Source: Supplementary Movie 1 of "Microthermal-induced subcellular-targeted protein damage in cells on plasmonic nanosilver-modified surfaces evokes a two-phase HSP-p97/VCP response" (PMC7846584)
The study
The authors grow human cells on culture plates coated with silver nanoparticles, which turn laser light into heat. A confocal microscope's laser can then heat chosen small areas inside single living cells, with the aim of damaging proteins there. They use this to study how cells deal with heat-damaged proteins.

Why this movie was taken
It is part of the first test of the method. The cells are U-2-OS (human osteosarcoma) on a nanosilver-modified Ibidi plate, expressing HSP70 tagged with GFP. HSP70 is a chaperone, a protein that handles unfolded or aggregated proteins. There is one panel, in greyscale; brighter means more HSP70-GFP. A 561 nm laser (15% power) was steered along a pre-defined path in one cell, which was then followed in time. The printed clock runs from 0.0 to 790.5 s over 200 frames, about 4 s apart on average. The exact moment of irradiation is not stated. The caption gives a 10 µm scale bar, but none is visible in the first and last frames.

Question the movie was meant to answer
Does the distribution or brightness of HSP70-GFP change in the cell after local laser heating, and if so where, how soon and for how long?

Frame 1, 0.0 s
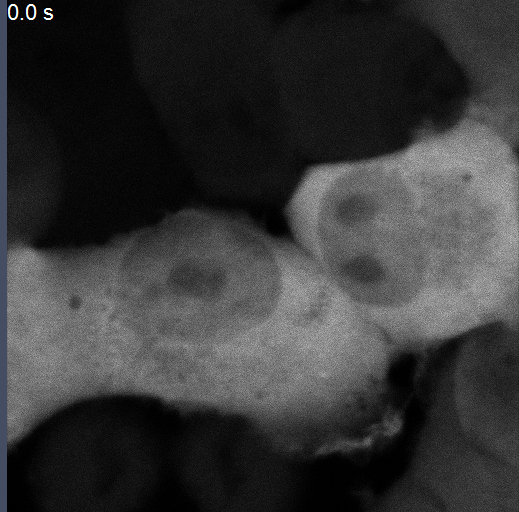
These osteosarcoma cells carry HSP70-GFP as a mostly soluble pool, ready to be recruited to damaged protein. From other work, HSP70 uses ATP, with J-domain co-chaperones and nucleotide exchange factors, to bind and release exposed hydrophobic stretches of unfolded proteins. It holds them soluble, helps them refold or passes them on for degradation. Free chaperone diffuses across a cell within seconds, but client-bound chaperone slows down, so local protein damage should show up as a local build-up of HSP70-GFP.

Two neighbouring cells express the reporter strongly and the cells around them only weakly, probably because expression is uneven. In both bright cells HSP70-GFP fills the cytoplasm, is lower in the nucleus and lowest in the nucleoli (two in one nucleus, one irregular nucleolus in the other). This fits unstressed cells, since strong whole-cell heat shock typically drives HSP70 into nuclei and nucleoli. Small dark spots in the cytoplasm are probably vesicles or lipid droplets that exclude the protein, and the dimmer zone beside the two-nucleolus nucleus may be packed with organelles. The bright, crinkled edge of the other cell is probably a membrane fold.

No line or cluster of HSP70 marks a heated path, so this frame serves as the baseline, although the irradiation time and target cell are not given.

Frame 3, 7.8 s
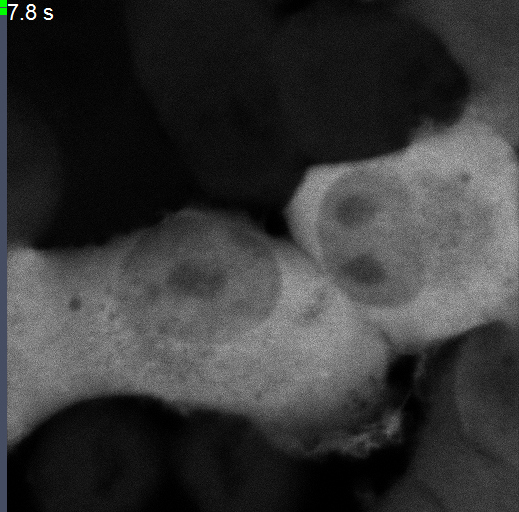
HSP70-GFP has not been recruited anywhere yet. Both bright cells keep the chaperone spread through the cytoplasm, lower in the nucleus and lowest in the nucleoli, and no line or cluster stands out above the frame-to-frame noise. Either the heating has not happened, or too little HSP70 has bound damaged protein to show. A mark that appears in the margin beside the image at 7.8 s might flag the laser step, but nothing here confirms that.

The cells are active meanwhile. The crinkled edge of the cell with the single nucleolus changes from a narrow bright line into a broader, lacy set of folds within about 8 s, which supports the earlier reading of a membrane fold and suggests a ruffle, probably driven by actin turnover. HSP70-GFP probably looks bright there because folded cytoplasm is thicker in the light path, so that signal should not be mistaken for a chaperone response. Small dark vesicle-like spots near that cell's nucleus also shift slightly, as expected of organelles in living cytoplasm.

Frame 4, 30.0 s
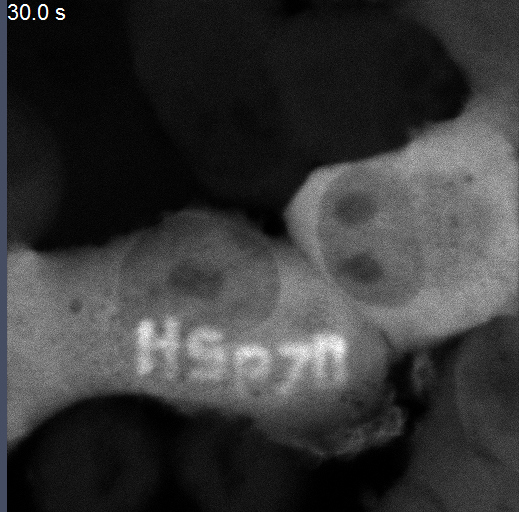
HSP70-GFP has now concentrated along the heated path in the single-nucleolus cell, spelling roughly "Hsp70" in the cytoplasm beside the nucleus. Imaging otherwise runs every 3.9 s, but it pauses for 22 s just after the mark at 7.8 s, so the laser step almost certainly falls in this pause. The response arises within that time, too fast for new HSP70 synthesis, so the existing soluble pool must supply it. Chaperone probably diffuses in and is held by heat-unfolded or aggregating proteins too immobile to blur the letters. The strokes differ in brightness, perhaps because heating, local protein content or the order of heating varied.

This cell's remaining cytoplasm dims by only about 2–5%, most around the "0", while the neighbour changes by less than 1%. That fits letters starting to drain the soluble pool. The whole treated cell gains about 3% in this optical section, so some chaperone probably also moves in from cytoplasm above or below. Its nucleus and nucleolus show no build-up, and the neighbour forms no pattern, so the response is confined to the path. Aggregation of the heated reporter itself, or altered fluorescence near the nanosilver, cannot be excluded without a control.

The ruffled edge keeps reshaping, so the cell remains active.

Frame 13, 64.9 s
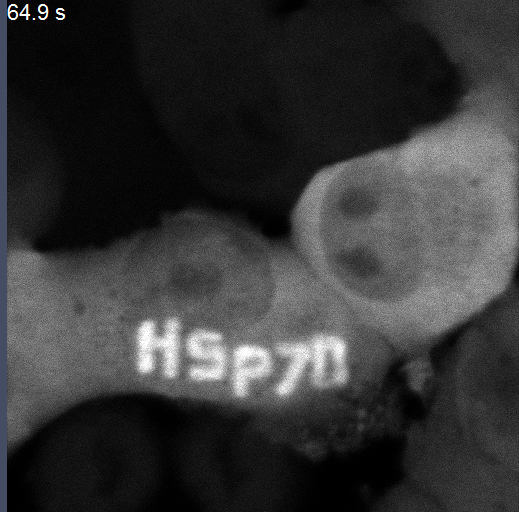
HSP70-GFP is still accumulating on the heated path, rising quickly until about 50 s and more slowly afterwards. Strokes that were faint, including the stem of the "p" and foot of the "7", largely catch up, so the earlier unevenness partly reflected different timing; the base of the "0" remains weaker. Since free chaperone crosses a cell in seconds, this slower build-up suggests that binding sets the pace, probably as J-domain co-chaperones load HSP70 onto clients or as aggregates expose more binding sites. The continuing rise makes an instantaneous optical artefact less likely, but does not exclude slow aggregation of the reporter.

The letters stay sharp, so the clients remain essentially immobile. Cytoplasm around them dims further, and the nucleus also darkens somewhat, consistent with a shared soluble pool being drawn down; the neighbour changes less.

The treated cell's ruffled edge loses its bright folds and becomes dim and granular, perhaps through ordinary remodelling or heat stress.

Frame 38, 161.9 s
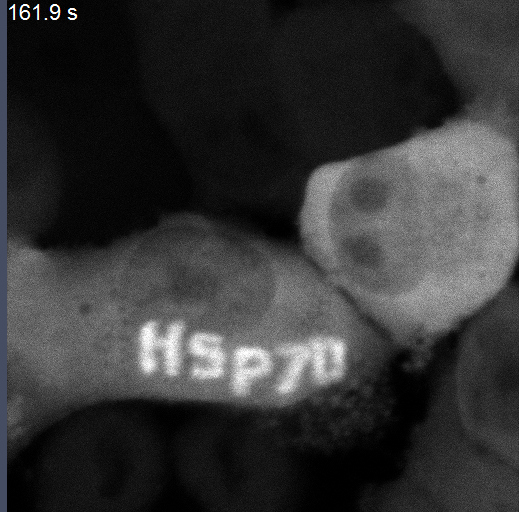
HSP70-GFP recruitment reaches its peak between about 75 and 105 s and then turns into a slow loss. By 161.9 s the letters' excess over nearby cytoplasm is about a tenth below the peak. Binding and release were probably near balance at the peak, and release has since edged ahead. The unheated neighbour brightens over the same time, probably because it thickens as it contracts, so bleaching does not easily explain the loss; a focus change in the treated cell could. Its cytoplasm also keeps dimming, so released chaperone does not yet refill the pool. The strokes remain narrow, so the chaperone is still held on nearly immobile material. The "H" and a nearby vesicle shift together toward the rest of the word, suggesting that the clients are embedded in cytoplasm that is deforming slightly. The nucleolus stands out less from its nucleoplasm, but hardly brightens, so a slight entry of HSP70 cannot be told from a focus change.

The cells also change shape. From about 96 s a dark gap opens along their contact, while the neighbour's margin and nucleoli move away from the treated cell and its lower protrusion shrinks. The neighbour probably retracts through actomyosin contraction, leaving small beads along its far margin that may be retraction fibres. Heat stress, light exposure and ordinary motility cannot be separated. It still forms no HSP70 pattern. The treated cell's granular edge persists, and a second granular patch appears at its far lower margin.

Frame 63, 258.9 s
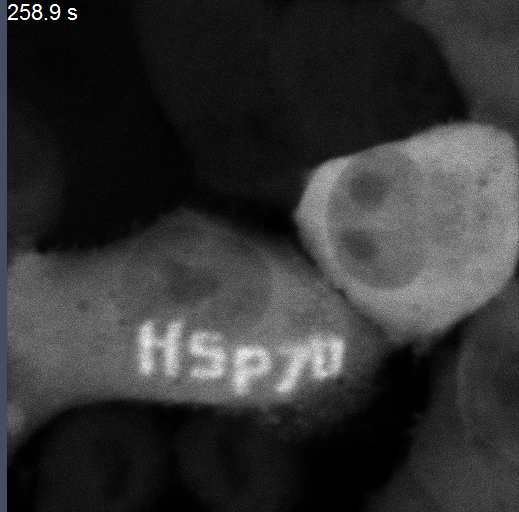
HSP70-GFP is leaving the heated path steadily. The letters lose about a fifth of their excess over nearby cytoplasm in this interval, yet stay legible and sharp, so much of the chaperone is still held on nearly immobile material. Release probably outpaces new binding, as ATP-driven cycles refold or extract some clients. The surrounding cytoplasm does not lastingly brighten, but chaperone released into so large a volume would be hard to see. The neighbour loses only about 4% of its brightness and the weakly expressing cells do not dim, which argues against simple bleaching as the main cause. Late on, however, the treated cell's nuclear border blurs, so a focus or shape change may contribute.

The treated cell's granular lower edge draws in toward the word as it dims, and the cell-free gap beyond it widens. This thin margin is probably being withdrawn by contraction or loss of adhesion.

The neighbour's retraction has largely slowed: its side facing the treated cell sharpens into a point and its lower granular fringe disappears, but its nucleoli move little. It still forms no HSP70 pattern.

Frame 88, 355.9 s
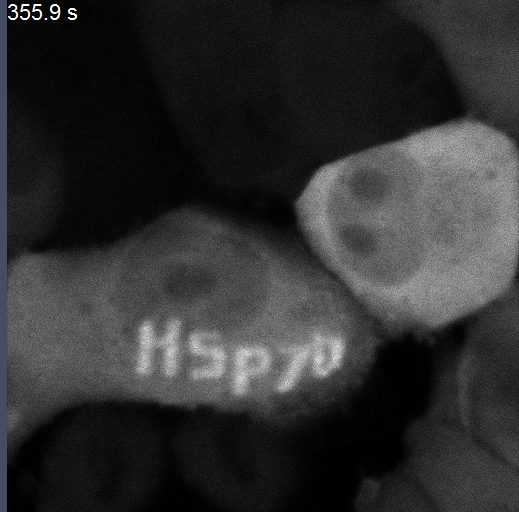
HSP70-GFP keeps leaving the heated path slowly. The letters lose another fifth of their excess over nearby cytoplasm, to a little over half the peak, but stay readable nearly six minutes into the recording. Some clients therefore remain unresolved or HSP70 keeps rebinding them. The strokes do not spread into a halo as they fade, which fits chaperone being released into the fast-diffusing pool while the remaining clients stay fixed. Whether those clients are being refolded, extracted or degraded cannot be told from HSP70 alone. The treated cell's nuclear border becomes clearer again while the letters continue to fade, so the blur noted at 258.9 s is unlikely to explain the decline. The neighbour and the weakly expressing cells dim too, but only by about 2–7%, so bleaching or a drift in brightness can account for only a small part.

The "0" narrows and skews, probably because the cytoplasm holding the clients deforms as this end of the cell reshapes; its granular lower margin becomes more filled in. The nucleolus now looks more compact and oval, through rotation, reshaping or a changed focal plane, without HSP70 build-up. The neighbour's lower margin retracts further, and a weakly expressing cell below it extends an edge into view.

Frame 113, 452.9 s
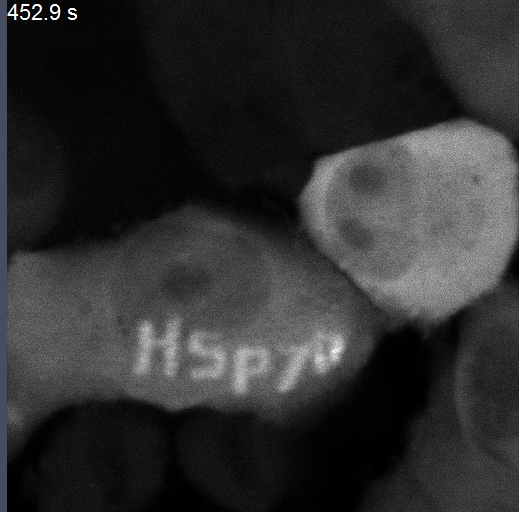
HSP70-GFP continues to leave most of the heated path, but slowly: "H", "S" and "p" fade further, to about half their peak excess, yet remain readable and sharp. Part of the client pool therefore still holds chaperone, probably because aggregates resist refolding or released HSP70 rebinds. The cytoplasm around them does not clearly recover its brightness.

The "0" behaves differently. Its strokes draw together, and from about 406 s its far side becomes a compact bright spot while the other letters dim. The clients are probably crowded together as this end of the cell contracts or folds, raising local signal without new recruitment; fusion of aggregates or renewed HSP70 binding cannot be excluded. The cell's granular lower margin also smooths and recedes, which fits local deformation.

The neighbour roughens its facing edge with tiny projections, most clearly at about 410–430 s, then largely smooths it, probably through cortical actin remodelling. Neither nucleus gathers HSP70. The weakly expressing cell below withdraws the edge it had extended.

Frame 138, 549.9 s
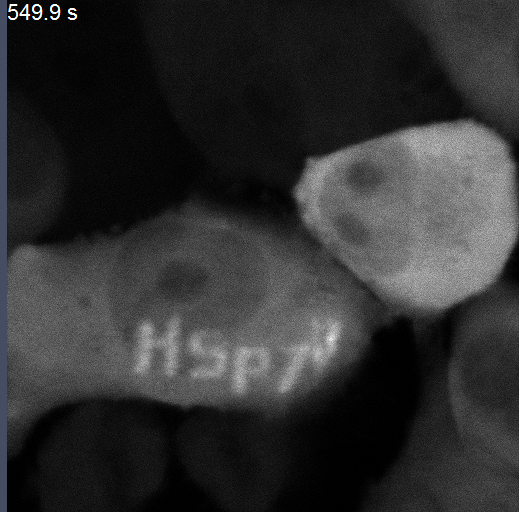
HSP70-GFP is still leaving the heated path: "H", "S", "p" and "7" dim slightly but remain sharp and readable about nine minutes into the recording. Their excess over nearby cytoplasm drops by about a fifth, to nearly 40% of the peak. The neighbour and the weakly expressing cells brighten slightly meanwhile, so bleaching is an unlikely cause of this loss. Some clients stay fixed and keep holding or rebinding chaperone, which fits a slowly cleared aggregate fraction better than quick, complete refolding; in extracts, the mammalian HSP70–HSP40–HSP110 system also dissolves large aggregates slowly (PMC3194798). Neither nucleus nor the nucleoli gather HSP70.

The "0" folds further into a narrow, slanted V. Its bright spot peaks at about 475 s, then stretches along one arm and dims while shifting slightly toward the nucleus side of the word. The cell's end also draws back a little. This change in geometry supports crowding of clients by local contraction more than fresh recruitment.

The neighbour's facing edge roughens again from about 499 s, with small rounded bumps that partly flatten, leaving a jagged point that has edged slightly outward. These are probably small blebs or actin-driven projections, showing that the earlier roughening was one of repeated episodes.

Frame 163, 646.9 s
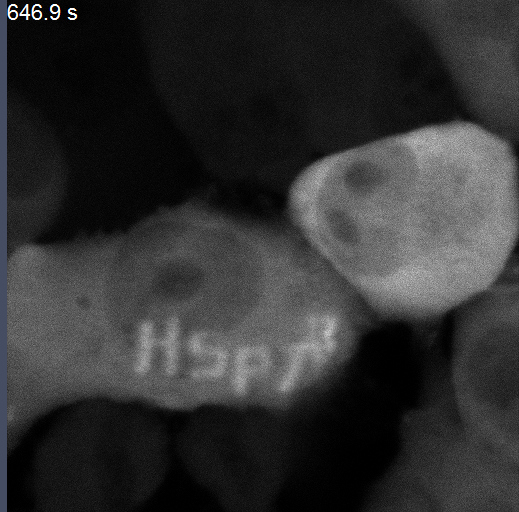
HSP70-GFP stays on the heated path more than ten minutes into the recording. "H", "S" and "p" lose only a little more signal and keep sharp strokes, so a slowly cleared client fraction still holds or rebinds chaperone. Their excess over nearby cytoplasm falls by about 13%, to a third of the peak, while the neighbour dims by only about 3% and the weakly expressing cells do not dim. Bleaching therefore accounts for little of this decline, and slow release probably continues. The nuclei and nucleoli still gather no HSP70.

The treated cell's end draws back further, bringing the folded "0" against the "7" until the two nearly merge. The bright spot in the "0" dims and becomes less distinct, mostly by about 600 s, although the clients remain crowded. That argues against sustained new recruitment there; the material probably shifted or tilted as the cytoplasm deformed, and some chaperone may have left.

The neighbour's facing edge loses its jagged bumps by about 600 s and rounds into a smooth lobe that bulges slightly outward. Its cortex has probably settled after the roughening, with cytoplasm filling the tip, so its earlier retraction has not continued on this side.

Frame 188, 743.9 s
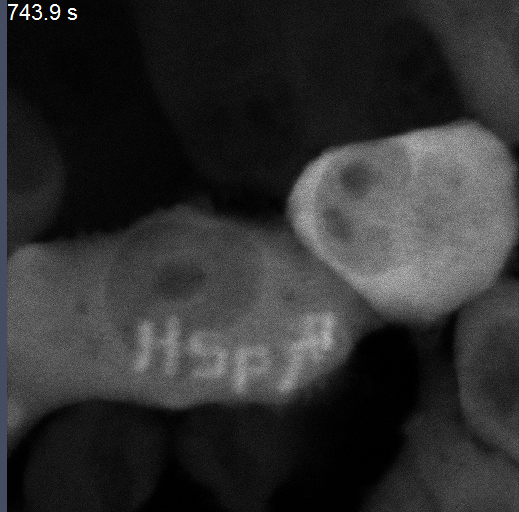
HSP70-GFP still marks the heated path about twelve minutes after it appeared. The letters in the treated cell lose only a little more signal while their strokes stay narrow, so the remaining clients are still nearly immobile and still holding or rebinding chaperone. The surrounding cytoplasm dims slightly rather than refilling, and the unheated neighbour dims by about the same 5%, so bleaching or a small focus change could explain much of this late loss. The folded "0" keeps its crowded shape against the "7", and its bright spot does not return, which again argues against renewed recruitment. Neither nucleus gathers HSP70.

The neighbour's nucleus becomes more clearly notched. A shallow indentation is already present as the interval begins, and it deepens gradually, with HSP70-rich cytoplasm showing between the two lobes. The nucleus may be deforming or turning as the cell rounds, or the optical section may now cross an existing fold. Its nucleoli shift slightly toward the smooth lobe facing the treated cell, so nucleus and cytoplasm are probably moving together.

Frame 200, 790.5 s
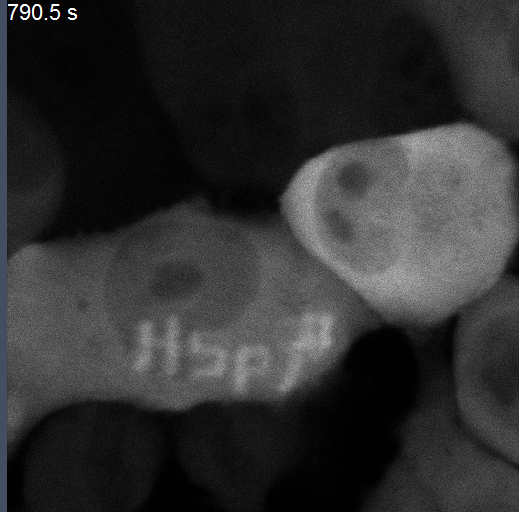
HSP70-GFP is still held on the heated path when the recording ends, about 13 minutes in. "H", "S", "p" and "7" barely change and stay narrow, while the folded "0" remains crowded against the "7". The response therefore forms within tens of seconds, peaks at about a minute and a half on the clock and then declines, leaving about 30% of the peak excess over nearby cytoplasm. The remaining clients are probably slowly cleared aggregates to which HSP70 keeps rebinding, but the movie ends before showing whether they are resolved. Neither nucleus gathers HSP70, so the visible build-up stays local throughout.

The neighbour pushes its smooth lobe further toward the treated cell, and from about 767 s the lobe narrows to a point. Its nucleoli hardly move, so the band of cytoplasm ahead of the nucleus widens. This is probably local protrusion or cortical reshaping rather than whole-cell movement. Its nuclear notch persists without clearly deepening, and it still forms no HSP70 pattern.

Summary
HSP70 normally moves through the cell as a soluble pool. It slows when it binds exposed hydrophobic stretches of unfolded protein, so local damage appears as local HSP70-GFP build-up. At 0–7.8 s both bright cells keep the chaperone diffuse, lower in nuclei and nucleoli. By 30.0 s the treated cell concentrates it on the heated path, which spells "Hsp70" beside the nucleus. Existing chaperone must supply this, since synthesis is too slow, and by 64.9 s the rest of the treated cytoplasm has dimmed by about 12%, as if drained, against 2% in the neighbour. Accumulation is rapid until about 50 s, slower afterwards, and peaks at about 75–105 s. HSP70 then gradually leaves, probably as ATP-driven cycles release some clients, falling to about half the peak excess by 453 s and 30% by 790.5 s, when sharp letters still remain. Their narrow strokes indicate nearly immobile clients, probably aggregates. Only the "0" clearly changes form, folding against the "7" as that end of the cell draws back. The neighbour retracts and reshapes but never forms a pattern.

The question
Yes: HSP70-GFP redistributes to the heated cytoplasm. The pattern is absent at 7.8 s, half-formed at 30.0 s, nearly at its peak by 64.9 s, fainter at 355.9 s and 549.9 s, and still readable at 790.5 s. The rest of the treated cell dims, while neither its nucleus nor the neighbour shows local build-up. The only pause in imaging, 7.8–30.0 s, follows a mark beside the image and almost certainly contains the irradiation. "How soon" is therefore within 22 s of heating for the first pattern, and roughly 45–100 s for the peak. "How long" has only a lower limit, nearly 13 minutes, with loss to half the peak after about seven. Unheated cells in the same field show little net dimming, so bleaching cannot explain most of the decline. One treated cell without a control still cannot separate release from focus or shape change, or client binding from aggregation of the reporter itself.

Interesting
First, the treated cell's soluble HSP70 does not recover as the letters fade. Between 64.9 and 790.5 s this cell loses about a quarter of its signal in the optical section, against about a tenth in the neighbour. Released chaperone may lie outside the section as the cell changes shape, or may leave the cell; degradation or cell-specific bleaching are also possible. I am fairly sure of the observation and unsure of the cause. Z-stacks, and photobleaching recovery on the letters, would measure total HSP70 and exchange with the pool.

Second, the "0" folds and briefly forms a bright spot (about 406–600 s, brightest at about 475 s) while the other letters keep their shape. Damaged protein is probably carried by deforming cytoplasm, and crowding raises the signal. I am fairly sure of the folding and less sure of the crowding. Z-stacks with an actin marker, with and without myosin inhibition, would test this.

Third, the treated cell loses its ruffle by 64.9 s and later withdraws its granular margin, and the neighbour retracts from about 96 s, with later episodes of edge roughening. Heat, light or ordinary motility could explain this; my confidence in a heat effect is low. Unirradiated cells and laser exposure without nanosilver would separate these.

